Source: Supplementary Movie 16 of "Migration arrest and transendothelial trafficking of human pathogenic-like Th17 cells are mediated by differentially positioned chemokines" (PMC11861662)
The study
The authors sort subgroups of CD4+ T cells from healthy donors' blood by their surface chemokine receptors CCR6 and CCR2, pass them through flow chambers lined with cytokine-activated human endothelial cells, and test what individual chemokine receptors do in the T cells' interactions with the endothelium.

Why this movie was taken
It is the TNF-α-alone condition in a comparison of endothelium activated with TNF-α or with TNF-α plus IFN-γ. The T cells are CCR6(high) CCR2+; the layer is human umbilical vein endothelial cells (HUVECs) plated at confluence on fibronectin and stimulated for 18–20 h. No blocker is listed. Single panel, greyscale DIC, 20× objective, no fluorescent marker. T cells are perfused at 37 °C at a shear stress of 0.75 dyne/cm² for 4 min, then 3 dyne/cm² for 16 min. The printed clock runs from 0 to about 20 min; the file has 99 frames, so about 12 s apart if evenly spaced. Flow direction is not stated. Scale bar 50 µm.

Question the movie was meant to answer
How do these T cells behave on TNF-α-activated endothelium under flow, and how many show each kind of behaviour?

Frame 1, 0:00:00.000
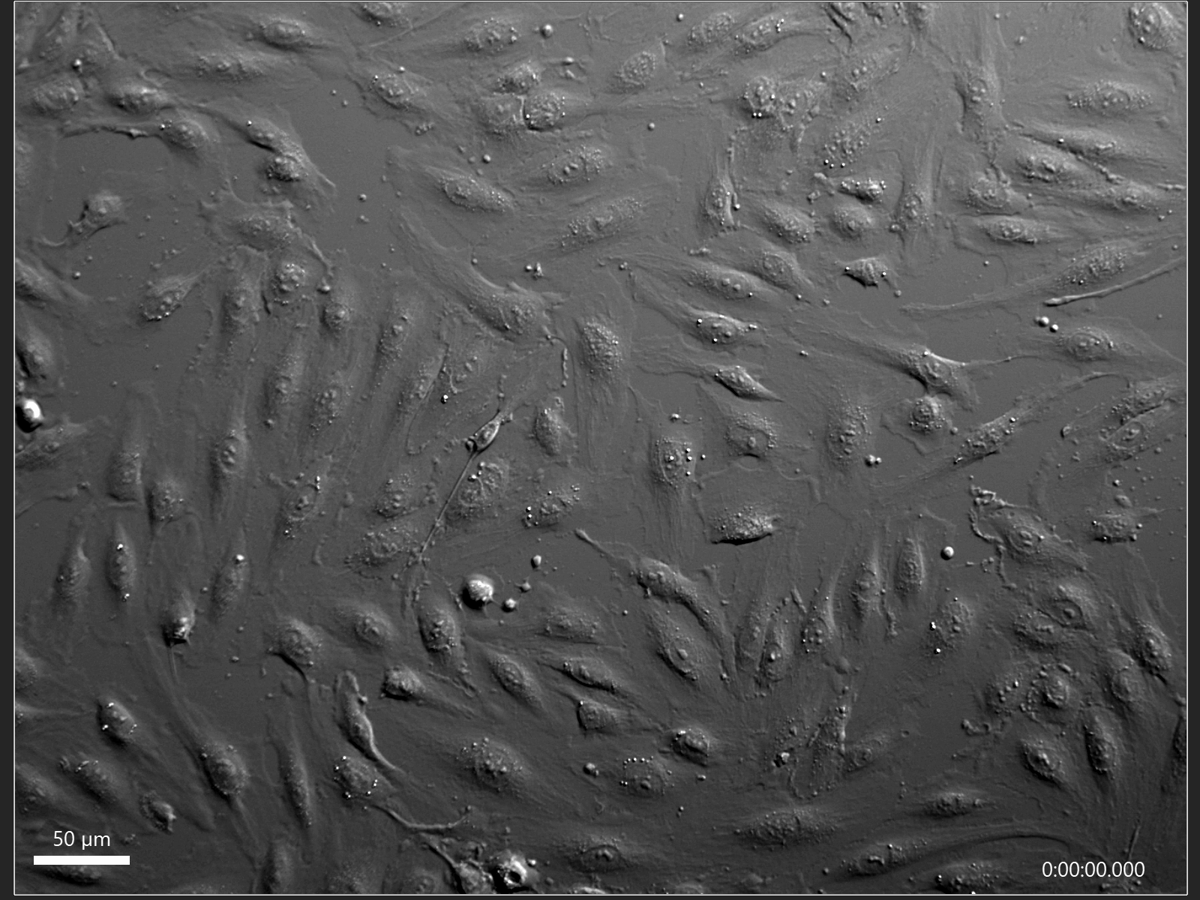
Activated endothelium is waiting here for T cells, with few or none yet attached. HUVECs spread over fibronectin form the vessel-wall side: their nuclei and granular perinuclear cytoplasm stand up in DIC, while their margins thin into nearly featureless sheets. Many cells are elongated, in locally aligned groups, as is common in cytokine-treated HUVECs. The smooth areas between cell bodies may be very thin lamellae or exposed fibronectin, so confluence is uncertain in places.

From other work, 18–20 h of TNF-α makes endothelium display E-selectin, VCAM-1 and ICAM-1 and present chemokines on its surface. Flowing T cells tether and roll on selectins or through α4 integrins; chemokine signalling then switches integrins to high affinity, so cells arrest, flatten, crawl, and some cross between or through endothelial cells. CCR6 and CCR2 are candidates for those signals, but none of these molecules is visible here.

The low-shear period should favour capture, and the rise to 3 dyne/cm² at 4 min will test how firmly captured cells hold. The few small, bright round bodies are mostly smaller than a lymphocyte and are probably debris or blebs; the larger ones could be rounded, dying endothelial cells. This frame is therefore the baseline for counting arrivals.

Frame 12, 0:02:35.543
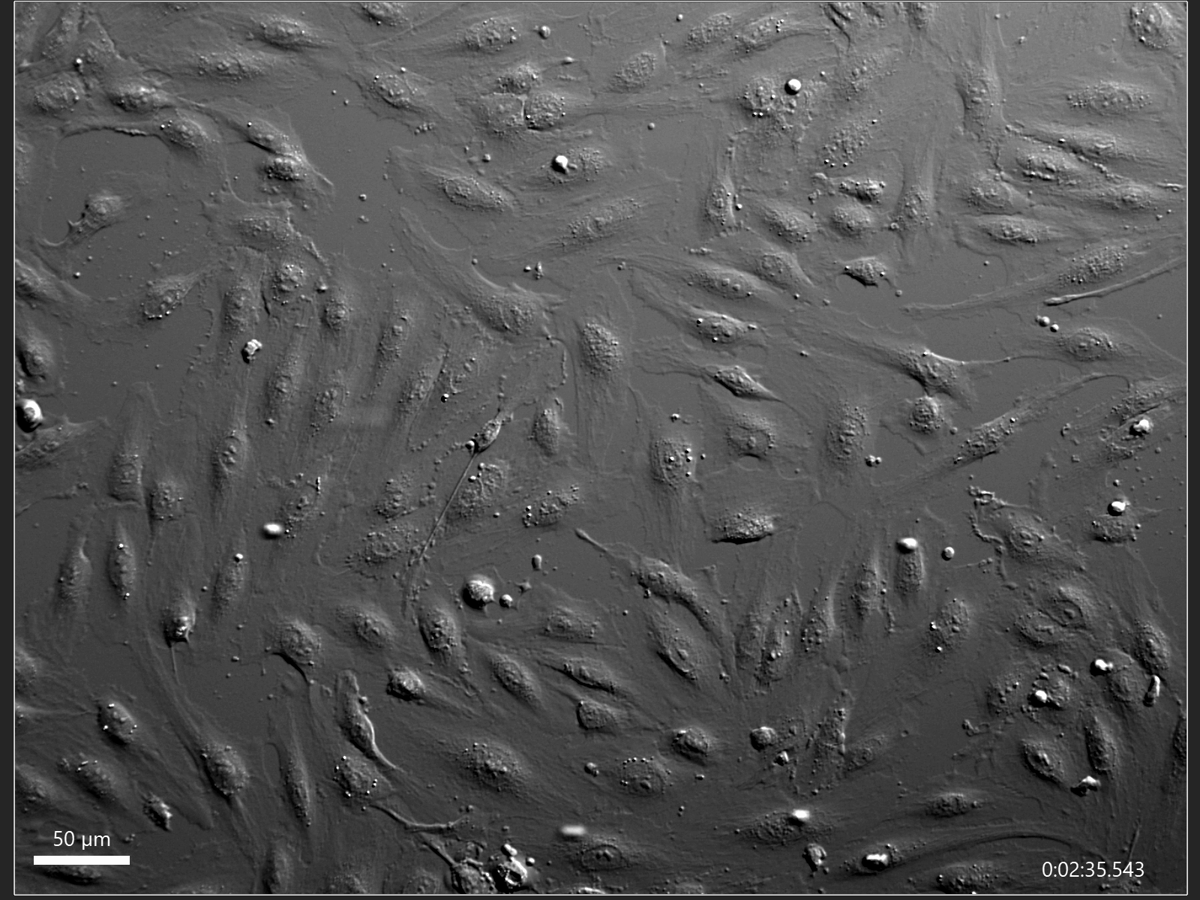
T cells are being captured at the low shear stress, and some go from arrest to crawling within tens of seconds. About a dozen bright, lymphocyte-sized cells now sit on the endothelium. The first, beside an endothelial nucleus at one side of the field, is there by 0:14 and begins to stretch along the nucleus by 0:42.

Smooth bodies blurred along one horizontal axis, which is probably the flow axis, are T cells moving near the wall. Most are gone by the next frame, so they are rolling, briefly tethering or passing by. Others hold still and become irregular, polarised shapes. One crept along an endothelial nucleus to its tip, and another moved about 10 µm in 1.5 min, both across the flow axis, so drag alone does not explain it. This suggests integrin-mediated adhesion and actin-driven motility, probably triggered by endothelial chemokines.

Two settled cells near the lower edge now look greyer and flatter. They may be spreading or starting to cross, but the contrast cannot yet separate these.

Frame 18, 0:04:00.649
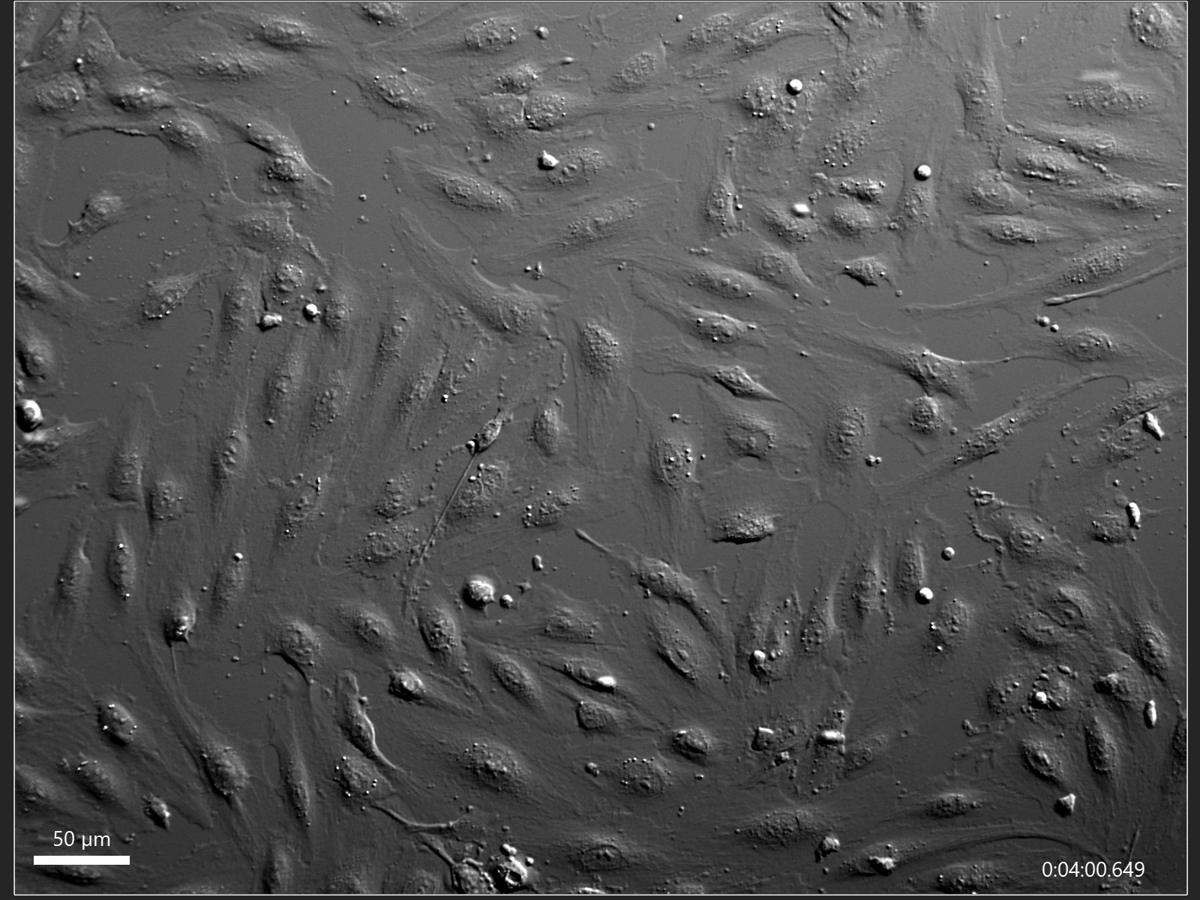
The low-shear period ends with capture still under way and several earlier arrivals polarising and crawling. Fourteen T cells have now held on from earlier frames, and about five further sharp bodies have only just appeared. Of the recent ones, one beside a cluster of endothelial nuclei has held its place since about 3:03, while other smooth bodies were gone by the next frame, so many contacts never become firm adhesion.

Among the arrested cells, one crept steadily about 18 µm in 85 s, mostly across the probable flow axis. Two near an edge of the field stretched from compact bodies into elongated shapes across that axis. This fits integrins supplying traction for actin-driven protrusion, probably after endothelial chemokine signals. Another cell stayed round and almost fixed throughout, so arrest does not always lead quickly to polarisation.

One crawler beside an endothelial nucleus changed from bright to low, grey relief. It is spreading or perhaps beginning to slip beneath the endothelium; a lasting change would favour crossing. The response to 3 dyne/cm² remains untested at this moment.

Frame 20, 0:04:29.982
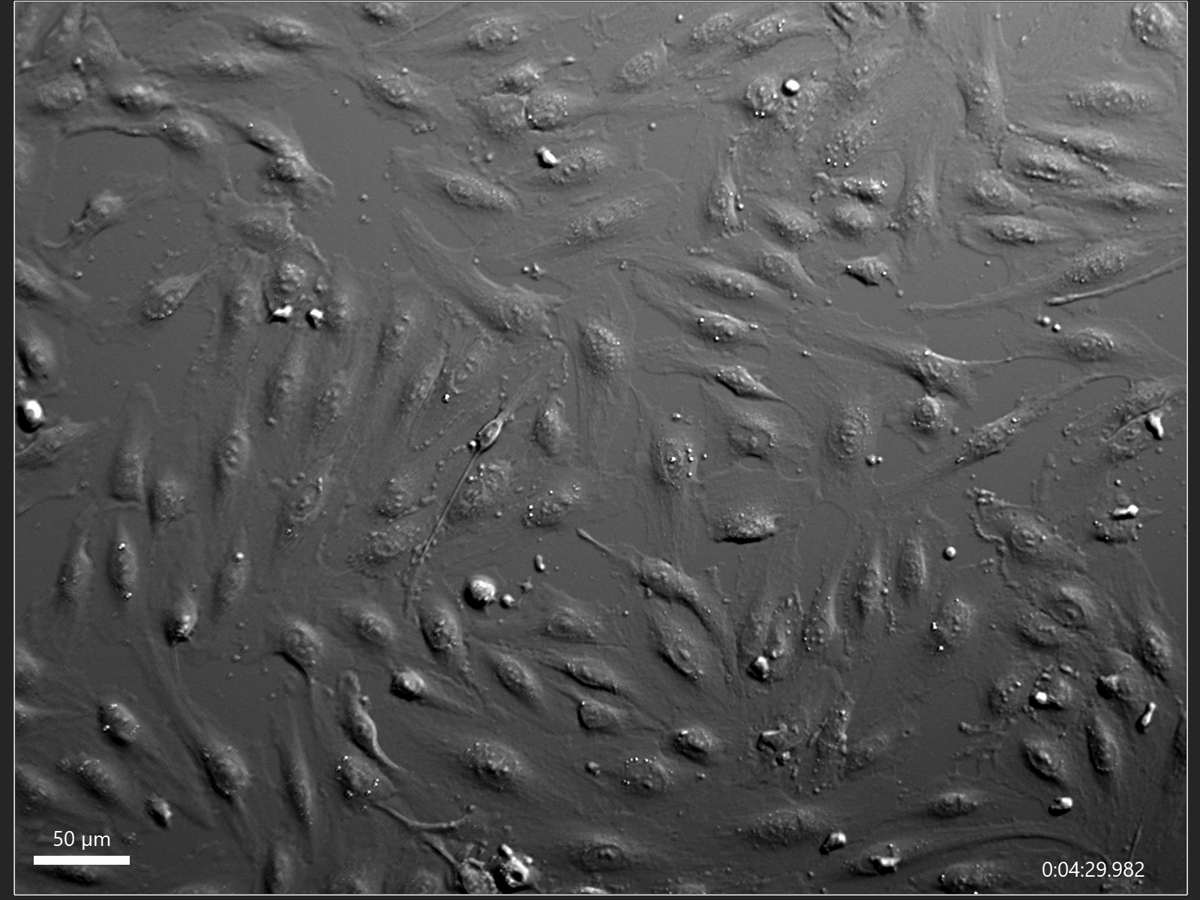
The step to 3 dyne/cm² ends the arrival of new contacts, yet it dislodges none of the T cells that had already settled. All fourteen cells held from earlier frames are still attached at 4:15 and 4:29, so their bonds carry a fourfold rise in shear. About five sharp bodies seen at 4:00 are gone by 4:15, but each had only appeared at 4:00. Brief contacts were turning over at about five per frame before the step, so these losses need not mean stripping.

What changes is that no new bodies replace them. Either the faster flow prevents tethering or T cells are no longer being delivered; switching to cell-free medium at the step is common in such assays, and the movie cannot tell which applies here.

Most of the held cells are irregular and polarised, consistent with integrin bonds that already bear load, but two round cells hold equally well. One elongated T cell has swung from across the probable flow axis to along it, perhaps pivoting on its attachment under drag or turning actively. In a neighbouring pair, the round cell has become irregular and its partner has crept several micrometres, so motility continues. No crossing is evident, although one T cell near the lower edge is broad and grey apart from a bright rim.

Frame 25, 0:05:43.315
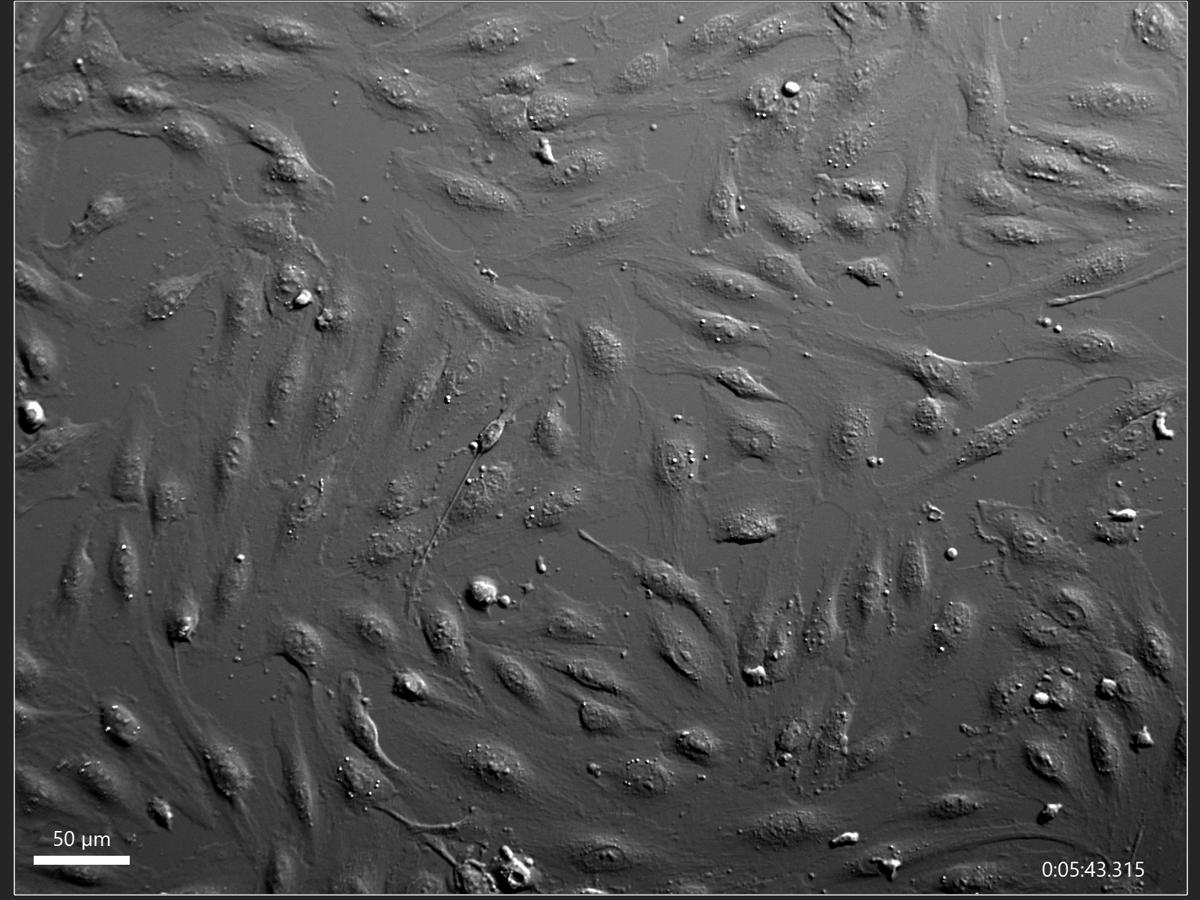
The T cells that survived the shear step are now crawling under 3 dyne/cm², with all fourteen still attached and no new capture. One near the lower edge, captured by 1:38, has lost its bright relief: a thin bright rim remains at 4:29, and from about 4:59 it is a broad, textured grey body that creeps and lengthens beside an endothelial cell. It is the first T cell to stay low after arresting, so it may be spreading or slipping under an endothelial margin.

One cell of the pair beside an endothelial nucleus travels about 15 µm in 73 s and ends up against that nucleus. A T cell among the endothelial cells at one side of the field moves about 11 µm, mostly across the probable flow axis, shortening from a rod to a compact shape with a projection. These varied directions and shapes point to actin-driven searching over integrin contacts, rather than passive drag. Two round T cells stay put.

The pair's other cell looks greyer, perhaps flattening, but a grey cell in a nearby cluster has brightened again, so low relief alone cannot show crossing. A ragged fragment leaves an endothelial margin and slides about 26 µm along the presumed flow axis, far faster at first than the T cells; it is probably debris.

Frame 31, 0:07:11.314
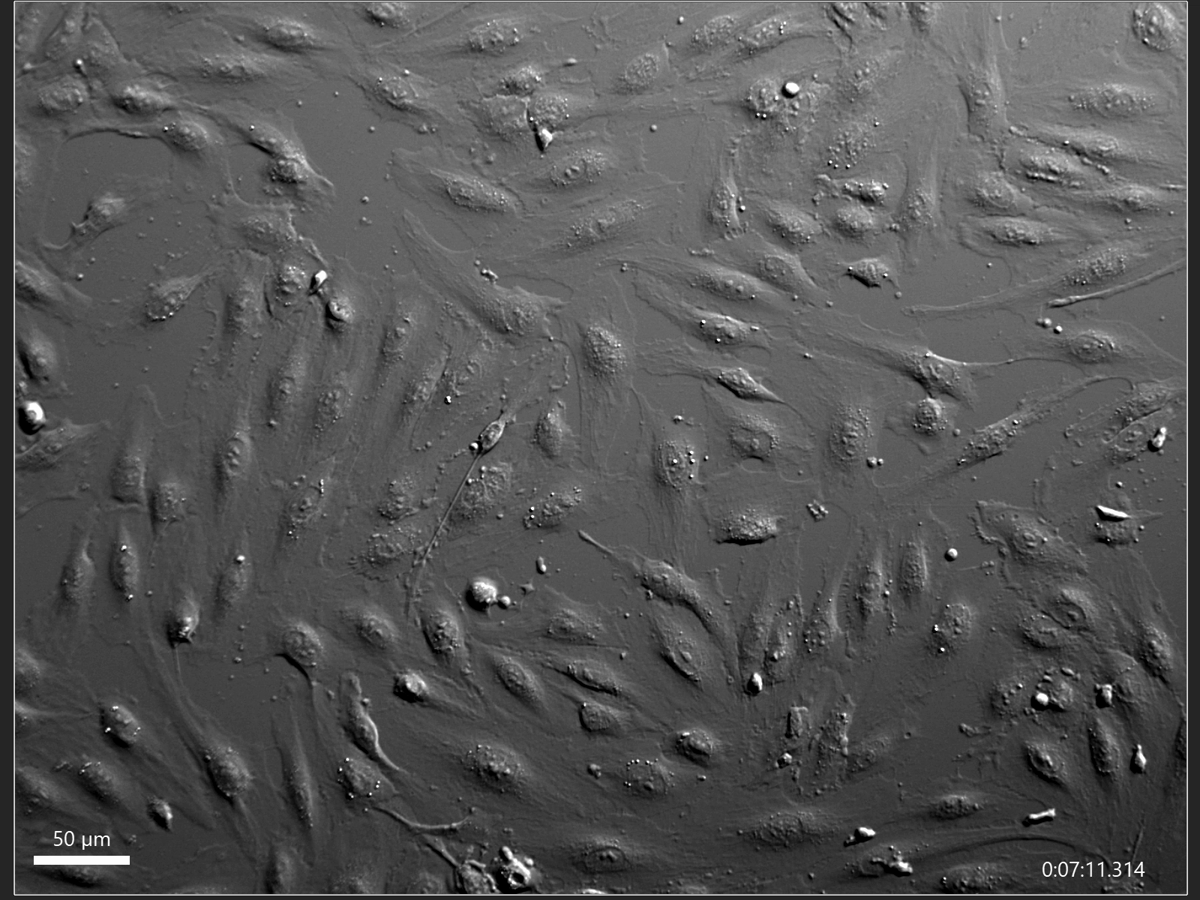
The attached T cells stay in a crawling phase under 3 dyne/cm², with no losses or new captures among the fourteen. The ragged debris gives a measure of passive drag: it jumps roughly 55 µm along the presumed flow axis within one 15 s interval, then lodges. That direction is probably downstream, since a weakly held body slides the same way in this study's TNF-α plus IFN-γ movie. By contrast, T cells move about 6–11 µm over the whole 88 s, in differing directions. One near the lower edge, and the bright cell of the pair leaving its endothelial nucleus, advance partly against it, so they are probably resisting flow actively. In other work, CD4+ T cells on TNF-α-treated HUVECs first crawl upstream, and blocking LFA-1 abolishes this (PMC6527389).

Several T cells remodel from irregular to rod-like shapes, fitting cycles of actin protrusion and rear retraction, while two round ones remain arrested.

The pair's grey cell keeps its low relief while moving about 9 µm. The T cell near the lower edge that went grey by 4:59 is still low; it sharpens in outline, lengthens and shifts about 8 µm across the flow axis. Both are candidates for crossing, but neither is shown beneath the endothelium.

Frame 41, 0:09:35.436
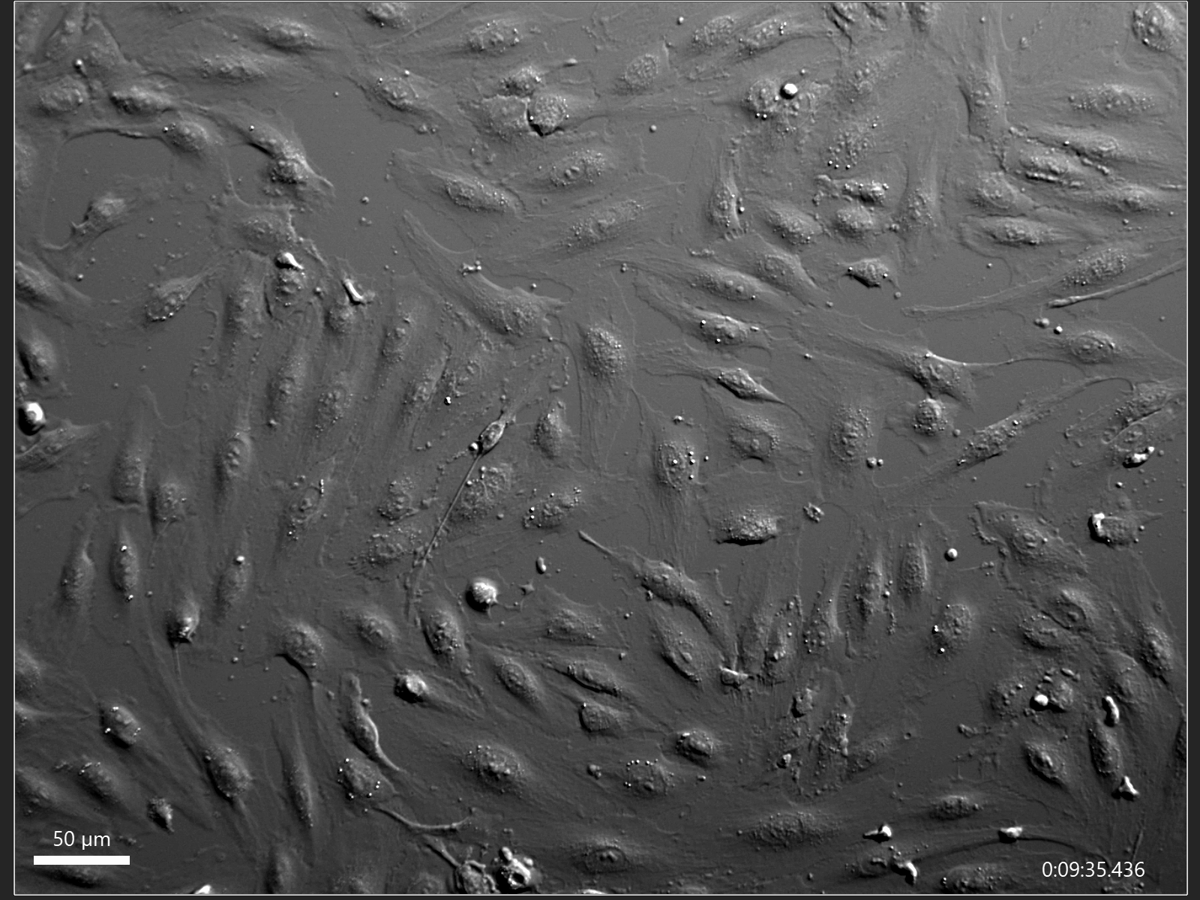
At least one T cell now appears to cross the endothelium, and a second may be starting, while the rest keep crawling under 3 dyne/cm². The first, wedged at the margin of an endothelial cell in the upper cluster, shrinks from its tail forward: it is still bright at 7:25, small by 8:23, only a sliver at 8:52 and gone by 9:21. The low dome left there is the endothelial cell's own granular perinuclear region, present from the start. A T cell disappearing into a margin without drifting away fits entry beneath that cell rather than detachment.

Another, at the tips of elongated HUVECs, loses most of its bright relief after 7:40 and spreads out, though a bright rim returns by 9:35. It may be partly under a margin or simply flattened on top.

The pair's grey cell becomes bright again, so it is now a weaker crossing candidate. The grey T cell near the lower edge moves about 10 µm and stays low.

Two crawlers near the lower edge travel about 17 and 10 µm in opposite directions along the presumed flow axis, so at least one opposes flow through active traction. Two round T cells remain arrested.

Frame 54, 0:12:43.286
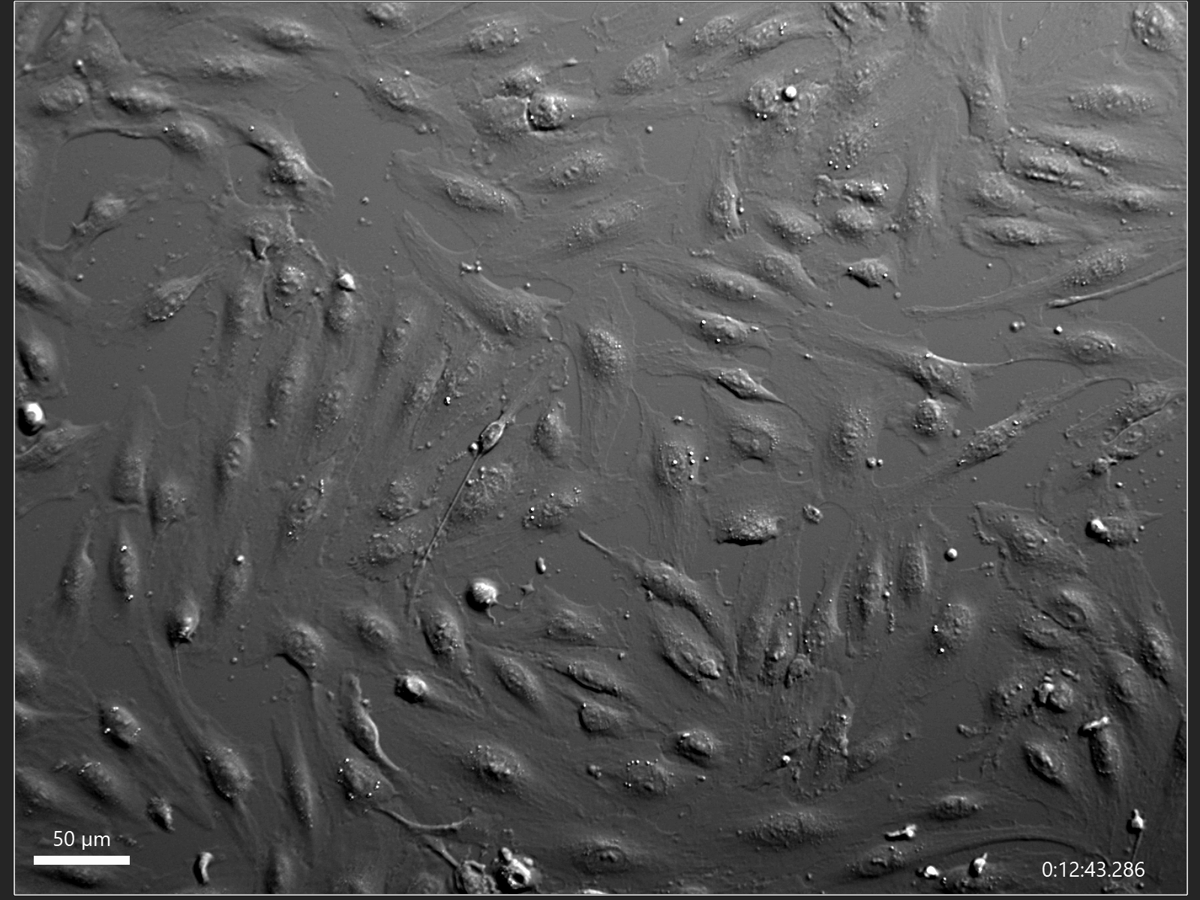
Crossing now appears to involve more T cells under 3 dyne/cm². The T cell that vanished into an endothelial margin seems to be moving beneath that cell: between 11:15 and 12:43 a lump shifts through its perinuclear dome while the endothelial granules remain in view. Two more lose their bright relief without leaving. One, creeping onto the margin of an endothelial cell above the aligned group, turns grey between 11:15 and 12:13 as it moves toward that cell's nucleus. The other, near the elongated cells at the side, is grey by about 12:13. In other DIC work, T cells beneath the endothelium lose the dark edge shadow of crawling cells and move flattened (PMC5810271).

The low T cell near the lower edge moves about 18 µm across the flow axis to the tips of the aligned HUVECs. It shows a bright ridge at about 10:18–10:46 before greying again, so its depth may vary.

In the granular cluster, a T cell that had stayed round since about 1:24 begins to polarise at about 11:44 and climbs beside the endothelial nucleus. The grey dome it uncovers is that nucleus, not a crossed T cell.

Near the lower edge, crawlers travel about 10–25 µm in differing directions, and another T cell has crawled into view there. One T cell beside the aligned group shortens from a rod to a compact body, and one near the upper edge is still round.

